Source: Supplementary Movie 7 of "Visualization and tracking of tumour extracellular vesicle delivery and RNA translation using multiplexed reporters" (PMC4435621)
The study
The authors build fluorescent and bioluminescent reporters to label extracellular vesicles (EVs) and their RNA cargo, and use them to follow EV release, uptake and exchange in culture and in tumours in living mice.

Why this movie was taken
It is a comparison for tumours whose cells carry membrane-targeted, palmitoylated GFP (PalmGFP). Here EL4 mouse thymoma cells express soluble, untargeted GFP (green). They were implanted in a dorsal skinfold chamber on a C57BL/6 mouse and imaged 9 days later, under anaesthesia, by multiphoton intravital microscopy. The field is the interface between tumour parenchyma and stroma; a companion movie shows the tumour core. Only tumour cells were given a fluorescent label; host cells are not visualized. Single panel; each frame is a maximum intensity projection of 11 optical sections 4 µm apart (40 µm in total). The printed clock (min:s) runs from 00:00 to 30:00. Scale bar 50 µm.

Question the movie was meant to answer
When tumour cells carry soluble rather than membrane-targeted GFP, what fluorescent objects, of what size and number, are seen at the tumour-stroma interface over time?

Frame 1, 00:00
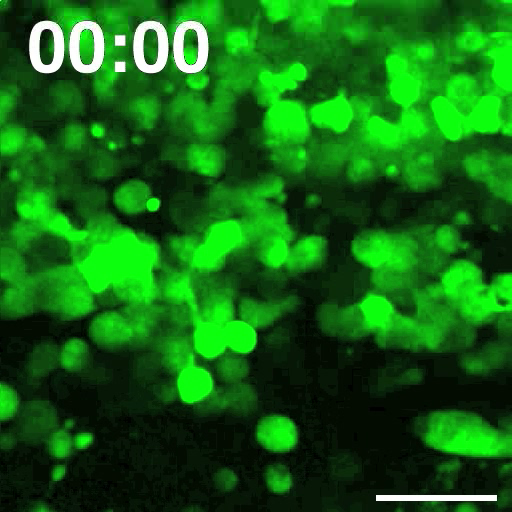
EL4 thymoma cells, a mouse T-lymphoma line, have been growing for nine days in a C57BL/6 skinfold and here meet the host stroma. Each tumour cell makes soluble GFP, which fills the cytoplasm and usually the nucleus. PalmGFP instead anchors in membranes and so labels vesicles that bud from them. Free GFP should enter a vesicle only as a sample of trapped cytosol, so small EVs would carry little, while large fragments such as blebs or apoptotic bodies could still glow. The movie therefore tests which extracellular objects remain visible without a membrane tag.

At the start, tumour cells form crowded, uneven clusters that give way to scattered single cells among dark gaps, probably unlabelled stroma, vessels or matrix. Most are rounded and about 12–18 µm across, filled with GFP rather than outlined by it. Their brightness differs widely, probably through expression and depth; the brightest are saturated, and the 40 µm projection merges overlapping cells. A few are elongated, and one thin process runs toward a bright rounded cell, perhaps a protrusion or a trailing tail.

Discrete small bodies are few and mostly about 3–6 µm. One touches a dimmer round cell, and others lie along the lower edge of the bright clump. The most fragment-like group lies on the stromal side: a round body about 10 µm across with three smaller ones beside it, about 4–7 µm, one carrying a thin tail. That arrangement would suit a cell breaking up or large blebs, but a single frame cannot show origin. Individual small EVs would be below optical resolution.

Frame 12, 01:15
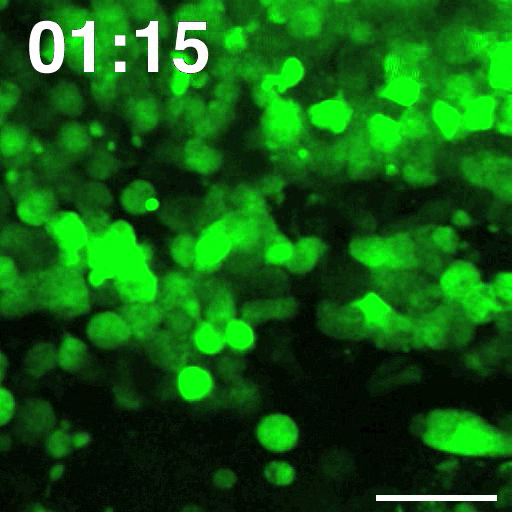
The tumour cells are actively changing shape while the small extracellular bodies stay largely put. Beside the large bright cluster, a narrow bright extension progressively thickens into a compact rounded body, as if a cell's cytoplasm were flowing into it. The cluster itself narrows and re-lobes. The thin process noted earlier fades away, and the bright cell below it becomes rounder, which favours a transient protrusion or tail over a stable bridge.

These changes within about a minute fit actomyosin-driven, amoeboid behaviour, common in lymphoid cells, although cells moving in depth would also alter this projection. Rounded cells at the stromal edge barely move, so whole-field drift is an unlikely explanation.

The dim cell shifts about 3 µm and now overlaps its bright 5 µm neighbour, which hardly moves. That suggests the body is not simply carried along by the cell, but overlap does not show uptake. No clear budding or release is visible.

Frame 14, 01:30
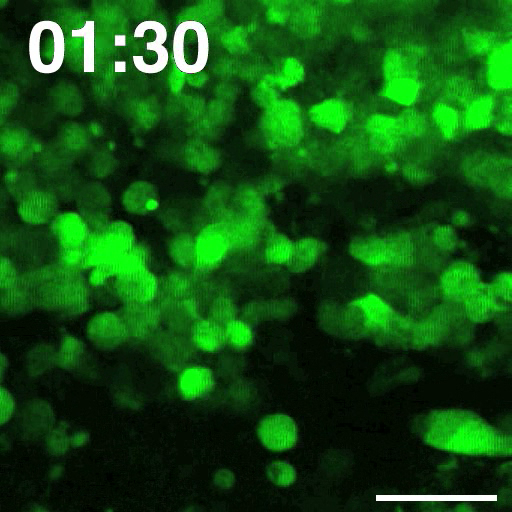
The tumour cells show no secure biological change over these 15 seconds. Cells across the whole field dim almost together, far faster than they could lose GFP by turnover. Fine striping appears too, so small tissue movement or a scanning change is the likely cause. The unequal dimming of neighbours suggests some focal shift.

With less saturation, the large bright cluster resolves into several rounded lobes, probably separate tumour cells packed together. The angular cell nearer the stroma now seems drawn out toward its neighbour, but this could be a real extension or a dimmer part no longer hidden by glare. Saturation and depth may likewise have contributed to the re-lobing I attributed to motility at 01:15.

The bright body, about 5 µm across, keeps its place over the dim round cell, so contact or overlap persists without evidence of uptake. Several fainter small bodies are harder to detect, but that does not show clearance, and I see no convincing new release.

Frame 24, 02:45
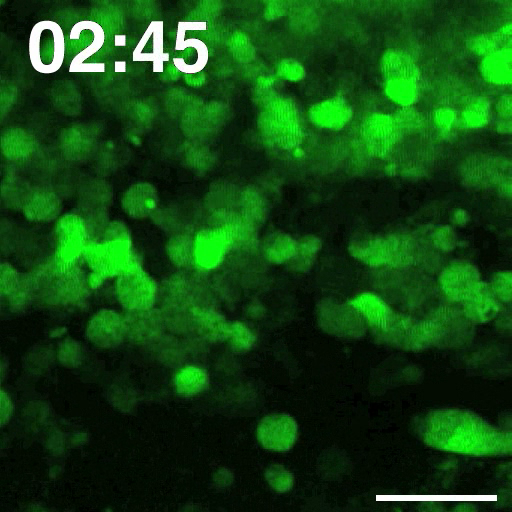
The tumour cells keep remodelling and shifting against one another, with little net travel and no clear fragment release. In the bright cluster, a dark gap progressively opens between the outermost cell and its neighbour, leaving a narrow link. This supports separate, packed cells, though the link could be contact, a protrusion or overlap. A nearby bright cell extends gradually toward dimmer cells, while several angular cells deeper in the tumour round up. Cycles of cortical contraction and protrusion could produce both changes.

Two rounded cells below the cluster lose their outlines in sequence: one dims first, then the other tapers and fades into an oblique streak. The round cell beside the cluster barely changes, so global dimming alone cannot explain this. Local movement in depth or elongation is likelier than death; lysis cannot be excluded.

The stromal-side group of small bodies also fades much more than the rounded cells near it, while its members hold their places. Leaving the imaged depth fits that better than dispersal, though leakage of soluble GFP from dying fragments would look similar. The small body stays over its dim round cell, with uptake still unproven. Another, near the upper clump, becomes clearer again, which fits a focal change rather than clearance.

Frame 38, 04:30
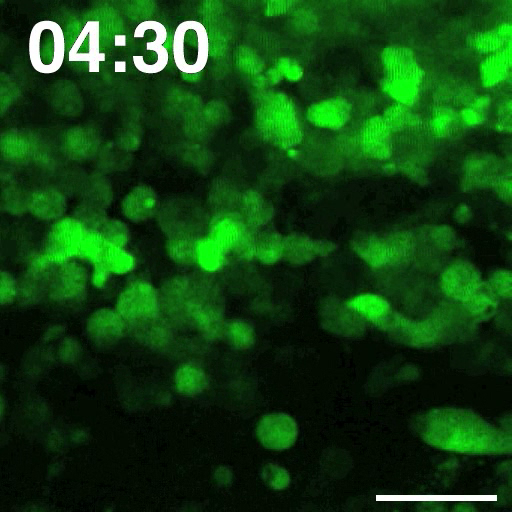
The tumour cells are moving cytoplasm within themselves as well as changing outline, as expected of amoeboid lymphoid cells driven by cortical actomyosin. In the bright cluster, the gap that had opened at 02:45 closes progressively into one oblique mass, while the round cell below separates from it. Earlier contact was therefore temporary, although overlap in depth could contribute. The neighbouring bright cell fills its dimmer extension into a rounded lobe behind a narrow waist, possibly bulk cytoplasmic flow. Beyond it, dimmer cells draw out a tapered tip by several micrometres, mainly after 04:00.

Deeper in the tumour, a dim cell elongates toward a small bright body, then rounds up around or over it, about 10 µm away within roughly 90 seconds. That body may be a cell tip rather than a free fragment; engulfment is unproven.

The roughly 5 µm body on the dim round cell persists but dims. A small stromal-side cell shows a clearer GFP-poor area, perhaps a vacuole or early damage. No release is evident.

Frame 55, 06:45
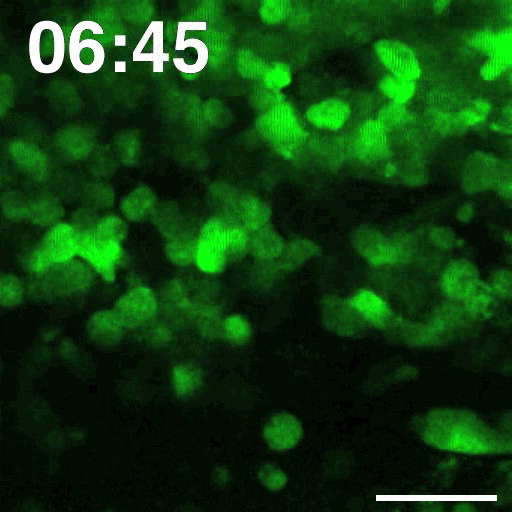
The tumour cells keep cycling between extension and retraction, and several apparent small bodies now look like parts of cells. In the upper clump, separate bright pieces draw together by 05:45 into one compact, rounded cell, more like lobes being pulled in by cortical contraction than free fragments. The whole field is about 10% brighter from 05:45 to 06:30, which helps fill the notch between them. The nearby large cell tapers onto the small body below it, which may therefore be its tip, though overlap remains possible.

The tapered tip seen at 04:30 stretches on into a finger until about 05:15, then retracts about 6 µm as a cell behind it rounds up, which supports a temporary protrusion. In the bright cluster, the oblique mass re-lobes and forms a new pointed end. At the clump's lower edge, a body about 4–5 µm across stands out around 06:00. It has lain within about 2 µm of that place since 00:00, so it did not form here.

The body on the dim round cell loses contrast after 05:00, shows better during the field-wide brightening, and by 06:45 is only faint at the cell's edge. Masking by the cell or a depth change explains this without digestion. The stromal-side cell's GFP-poor area remains visible without steady growth, so there is no sign of progressive damage.

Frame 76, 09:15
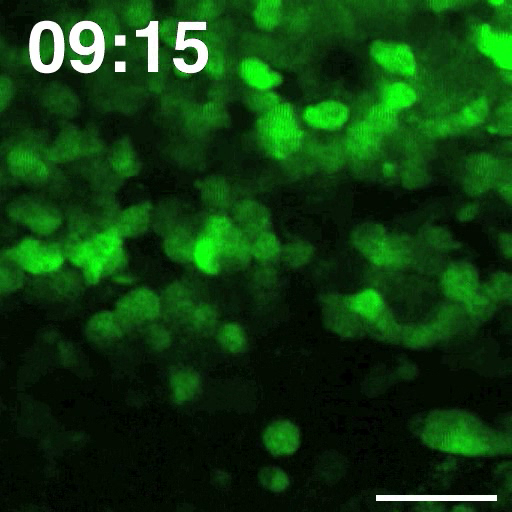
The dim round cell that has carried the 5 µm body switches quickly from round to elongated. It keeps its shape until 07:15, stretches obliquely by 07:30 and reaches the bright cluster by about 08:00, its centre having moved some 6 µm, then stays there. A rounded stromal-side cell shifts less than 1 µm meanwhile, so this is not tissue drift. Such a burst and pause fits polarised cortical contraction in a lymphoid cell, though the contact may only be overlap in depth. The body does not go with it: a faint spot stays where it was, now at the far corner of the stretched cell. That argues against the body having been taken up by this cell.

In the cluster, the left part of the oblique mass shifts outward about 8 µm and separates, again showing packed cells rather than fusion. By about 08:45–09:15 a thin process becomes visible between the cluster's underside and the round cell below it, probably a protrusion or tether.

In the upper clump, the compact bright cell and its dim neighbouring lobe become one elongated bright body, probably by cytoplasmic flow or movement of the cell. The large cell below loses its pointed end and rounds up, supporting its "small body" as a retractable tip. The 4–5 µm body at the clump's lower edge persists almost in place and remains a candidate free fragment. I see no release.

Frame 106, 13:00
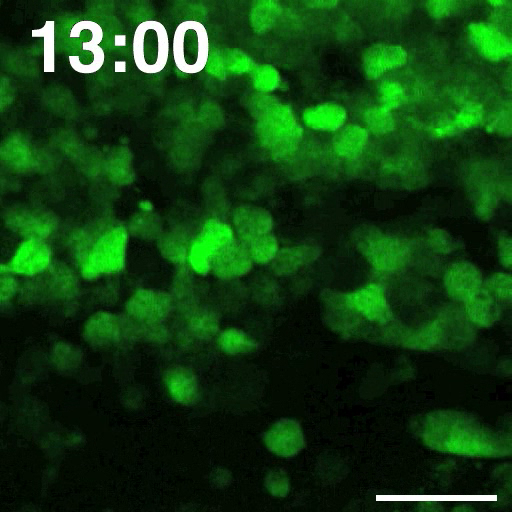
A tumour cell draws away from the small body it had covered, and the body comes back into view unchanged. The dim cell that stretched to the bright cluster carries a knob at its far corner by 09:45–10:30. The cell body then rounds up, dims and withdraws, while the knob stays put and stands clear as a sharp body about 4–5 µm wide by 13:00. It looks like budding, but the knob sits where the bright body seen since 00:00 has always been, having drifted only about 4 µm in 13 minutes. A pre-existing body uncovered by a moving cell, helped by a change in depth, is therefore the best reading. No new fragment has been shown to form. The body could still be an older bleb or apoptotic fragment with trapped GFP, and its persistence through the cell's passage argues against uptake.

In the cluster, the ragged, lobed cell pulls in its projections and becomes compact and angular by about 12:30. The thin process beneath it swings from oblique to steeper and reaches toward the round cell below for several minutes. Stromal-side cells, previously rounded, also begin to polarise: one draws out a point and its neighbours become less circular, so they can deform too. The body below the upper clump keeps its place but grows fainter toward 13:00.

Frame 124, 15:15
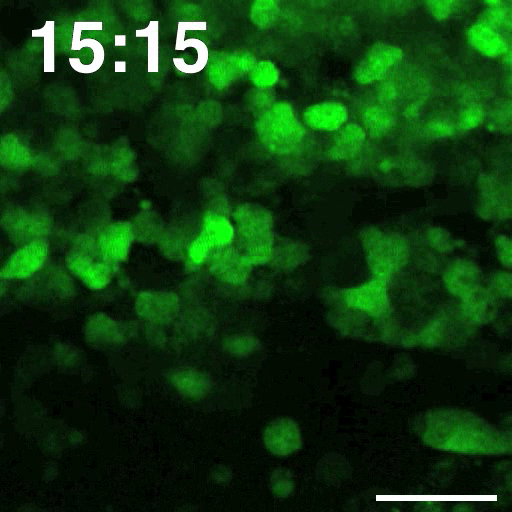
The tumour cells keep deforming where they are packed together. The angular bright cell beside the GFP-poor gap holds its shape until 13:30, then draws out, bends and forms two lobes separated by a dim cleft at 15:15. Constriction of a motile cell, or two cells sliding out of overlap, could produce this. Cytokinesis is less supported because no rounded mitotic stage preceded it. The thin process beneath it, visible on and off since about 08:45, brightens at 13:45 along the gap's edge and is broader by 15:15, so it may be a lasting tether or protrusion that changes angle. The bright cell across the gap narrows at a waist as one end rounds, consistent with cytoplasm moving between lobes.

Two stromal-side cells elongate and dim, and one shifts about 3–4 µm while the round cell below hardly moves. That favours polarisation, perhaps with movement in depth, over tissue drift alone.

The persistent 4–5 µm body is brightest around 13:30, then fades in place, partly with its neighbours, while the dim cell's tip lies just below it. It neither travels nor shows a clear neck. It behaves like an object lodged in place, though attachment out of focus cannot be excluded.

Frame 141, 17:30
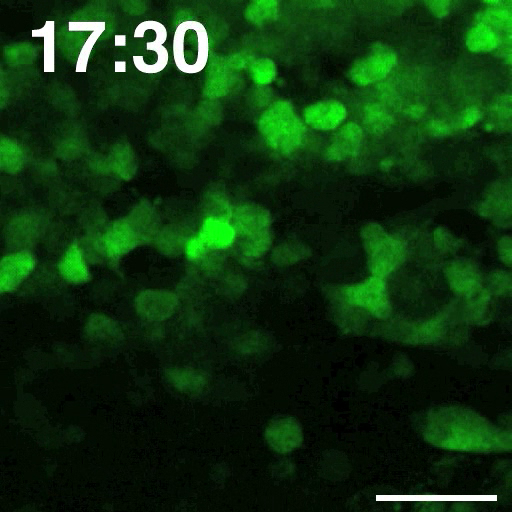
The two lobes beside the GFP-poor gap now behave as separate tumour cells. The outer one is detached by 15:45, draws out a point around 16:00 and compacts into a triangle by 17:00, ending about 7 µm outward while its partner stays and dims. That favours cells sliding out of overlap over constriction of one cell. A cell farther out shifts the same way, so local tissue movement may contribute.

In the bright cell across the gap, one lobe rounds and swells while the other shrinks behind a narrower waist, consistent with contraction pushing cytoplasm between lobes, although two overlapping cells remain possible.

The persistent 4–5 µm body fades as the dim cell's tip reaches it by about 16:30–17:00, so the cell probably covers it again. A second, dimmer speck comes into view nearby from about 16:00, while the first is still visible. It is therefore another object, not the first one displaced. It shifts about 4 µm toward the cell by 17:00, then slows. This is slow movement of a small body, but whether it is free, carried by an unlabelled cell or the end of a faint process cannot be told.

The stromal-side cell with the GFP-poor area nearly disappears, but nearby dim objects fade too, making depth movement likelier than lysis.

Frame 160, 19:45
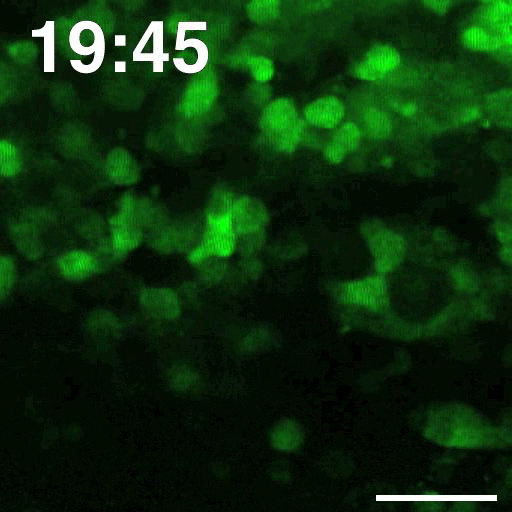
The tumour cells reorganise quickly without exchanging places, and one cell in the inner part of the field now makes a clear displacement. It starts as a dim, angular shape beside the compact cell of the upper clump, then moves steadily away by about 10 µm. It brightens and sharpens into an oblique oval as its neighbours dim. Roughly 4–5 µm/min fits amoeboid lymphoid crawling, probably combined with a move into focus.

The triangular cell by the GFP-poor gap turns nearly in place: it loses its point by 18:45 and lies sideways by 19:00. Cortical tension rearranged around its border could do this. An angular cell above it also rounds up as its dim side-extension is lost.

In the bright cell across the gap, the swollen lobe elongates and its waist largely disappears, so the earlier constriction was temporary. Dimming by 19:45 exposes uneven internal brightness, leaving overlapping cells possible.

The body about 4 µm wide below the upper clump stays put; it is the same one seen there since the start. The dim speck beside the often-covered body moves several micrometres farther along the dim cell's border, then pauses from about 19:15. Such a slow, unsteady path fits passive carriage by neighbours. I see no new release.

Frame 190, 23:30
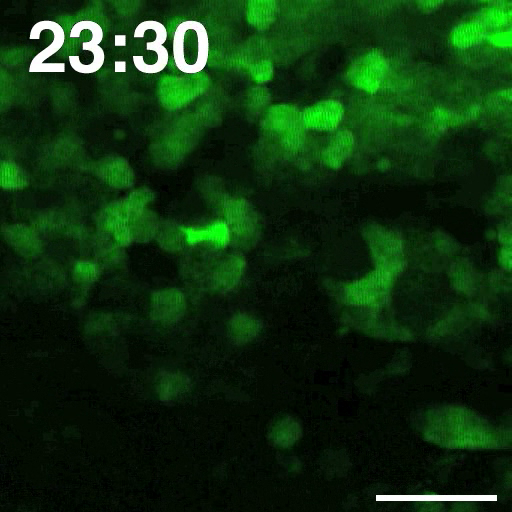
The tumour cells are squeezing and re-forming around one another. The brightest cell near the stromal edge loses its trailing lower part by about 21:00, then lies crosswise and draws out into a narrow, dumbbell-shaped bar about 20 µm long. No rounded mitotic stage precedes it, so amoeboid squeezing between neighbours fits better than division, although overlap remains possible. Deeper in the tumour, a bright oblique oval pulls away from its dim partner and broadens, while the partner lengthens, showing two cells.

The slow speck seen since about 16:00, roughly 4 µm wide, leaves its pause after 20:45 and drifts about 3–4 µm to a nearby lobed cell, which sends a point to it by 22:15. After that the two cannot be separated. Contact or overlap is supported; uptake is not, and the cell may have drawn in a faint process to which the speck belonged. An oval cell across a dark gap shrinks progressively from about 16 to 9 µm with a faint tail, probably by contraction and depth movement, though fragmentation is possible.

On the stromal side, a dim elongated cell rounds and brightens, reversing its polarised shape. The body below the upper clump stays put; I see no clear release.

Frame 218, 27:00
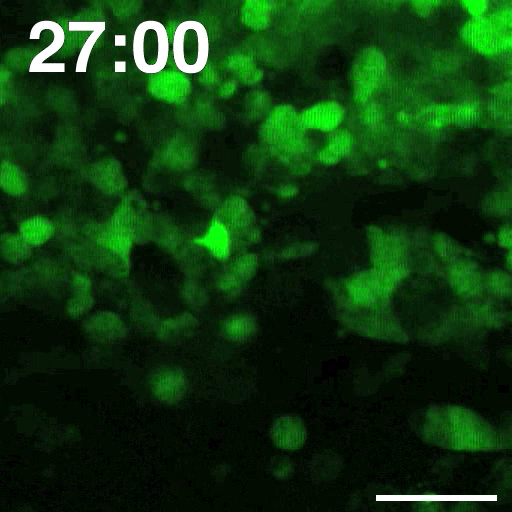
The bar-shaped tumour cell near the stromal edge pulls itself together into one compact body. Its cytoplasm gathers at one end by 25:15, leaving a point that largely shortens by 26:30, before a finer spike reappears at 27:00. It does not separate into daughters, which supports amoeboid squeezing over division. Beyond the upper clump, a rounded cell pushes out a narrow, knob-tipped tail by 24:00, then lengthens into a tapered oval by 26:30, so that knob looks like part of the cell.

The shrinking oval noted at 23:30 fades while a lobed body persists where its tail lay. Cytoplasmic flow or depth movement could explain this better than fragmentation.

Several small objects come into view between about 25:30 and 27:00. Dim bodies about 3–4 µm wide, some ring-like, lie beside an angular cell's tip, and a group of roughly 5–8 µm bodies occupies the inner tumour. In the dark gap next to the bright cell, an oval body about 6–8 µm, two specks about 3–4 µm and a slim rod about 15 µm long sharpen together without moving. Blebs or apoptotic fragments are possible, but their joint appearance as dim areas brighten points to a shift in depth rather than release; no detachment is visible. Two older small bodies stay put.

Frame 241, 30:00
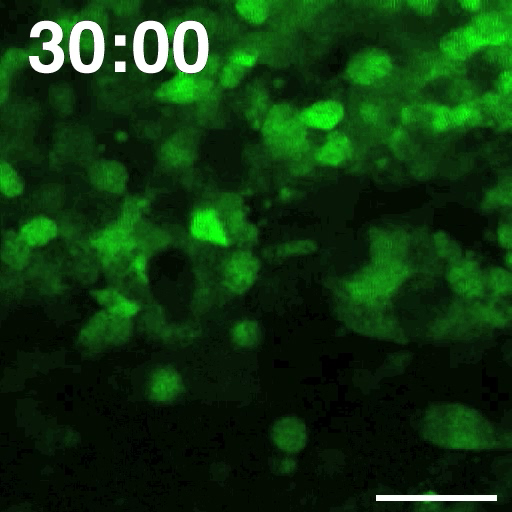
The tumour cells stay motile to the end, and some suspected fragments now look like parts of cells. The bright former bar-shaped cell loses its spike by 28:00, lengthens, then gathers most of its cytoplasm at the opposite end from a new point by 30:00, as if its polarity had turned. A dim two-lobed cell at the stromal edge tilts by 27:45, then moves about 8 µm to meet its rounded neighbour by 29:45. As they meet, the mover dims and the neighbour's near corner brightens. About 3–4 µm/min fits amoeboid crawling, though overlap remains possible. A tapered cell deeper in the tumour pulls in its tail and becomes oval.

Contrary to my 27:00 suspicion, much of the inner group of 5–8 µm bodies resolves into one oblong cell by 28:15–28:45, weakening the case for apoptotic fragments. The ring-like bodies are lost. A spot at the angular cell's tip brightens from 28:30 to 29:30, then fades; it lies within about 2 µm of where the long-lived body was covered at 17:00, so it may be that body uncovered again. The oval body, two specks and rod in the dark gap remain in place.

One body deep in the tumour, about 4 µm wide, and the one below the upper clump also stay put. Soluble GFP has thus shown few, mostly stationary micrometre-sized bodies and no proven release; smaller EVs could be present but undetected.

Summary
EL4 lymphoma cells meet the host stroma here as a crowded, motile population that keeps changing shape. Soluble GFP fills each cell, so it reports where cytoplasm goes. By 02:45 the bright mass seen at 00:00 had resolved into separate lobes and cells. Cells then repeatedly extended, retracted and slid past one another: a tapered tip grew until about 05:15 and was pulled back by 06:45, overlapping cells parted at 15:15–17:30, and one cell moved about 10 µm by 19:45. Another stretched into a bar by 23:30, then compacted by 27:00 without dividing. Cortical actomyosin probably drives this, as in other amoeboid lymphoid cells, though depth shifts account for part of it. EL4 cells imaged in mouse colonic vessels also mix motile and lodged cells, with about a quarter moving (PMC5838227). Scattered stromal-side cells mostly stayed rounder and moved less, with brief polarisation around 13:00–15:15. Knobs, tails and clustered bodies often proved to be parts of cells. Overall dimming, partly in field-wide steps, is not evidence of GFP loss or death.

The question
The movie answers partly. With soluble GFP, most fluorescent objects are whole tumour cells, usually 12–18 µm across. Discrete small bodies are few, roughly ten at 00:00 and about a handful of clear ones later, mostly 3–6 µm. They include a tight stromal-side group that fades in place by about 03:00, and several that come into view together after 25:30; both look mainly like changes in depth. Most bodies hold their place. One beside the bright cluster can be followed from 00:00 to about 17:00 with only some 4 µm of drift, while a tumour cell slides under it and later withdraws; another, below the upper clump, stays throughout. The apparent budding at 13:00 was this older body being uncovered. One dim speck moved, slowly, from about 16:00 until it met a cell by 22:15. No release or uptake was proven. The count is approximate, because focus and brightness vary and the projection merges depth. Individual small EVs are below resolution and would hold little free GFP, so their absence cannot be concluded. The companion PalmGFP interface movie looks very different, with outlined cells and many fine bright points between and inside them, so the membrane tag reveals objects that soluble GFP does not. The soluble-GFP core movie, like this one, shows only a few compact bodies. These are different tumours and imaging settings, so the contrast does not measure how many EVs each released.

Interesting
Rounded GFP-poor spaces become clear between tumour cells. One, roughly 20–25 µm across and ringed by dim cytoplasm, is distinct by about 09:15; another starts as an irregular gap by 02:45 and is a smooth oval of about 19 by 29 µm by 30:00. They could be unlabelled host cells, vessels or gaps left by moving cells. The spaces are clear, but their identity is unknown. Labelled macrophages and injected dextran would distinguish these.

A spindle-shaped object at the stromal side, over 30 µm long, keeps its place and outline throughout while packed cells remodel. It could be an enlarged tumour cell, overlapping cells or a host phagocyte that ingested GFP. My confidence in its persistence is high, in its identity low. A host membrane reporter and unprojected stacks would tell.

Packed cells deform more than isolated stromal-side cells, so crowding may promote amoeboid motility, as strong confinement raises cortical myosin II and triggers amoeboid switching in zebrafish progenitor cells (PMC4328143). Confidence is moderate, since dim cells are harder to follow. Tracking in three dimensions, with myosin inhibition and confinement in microchannels, would test it.

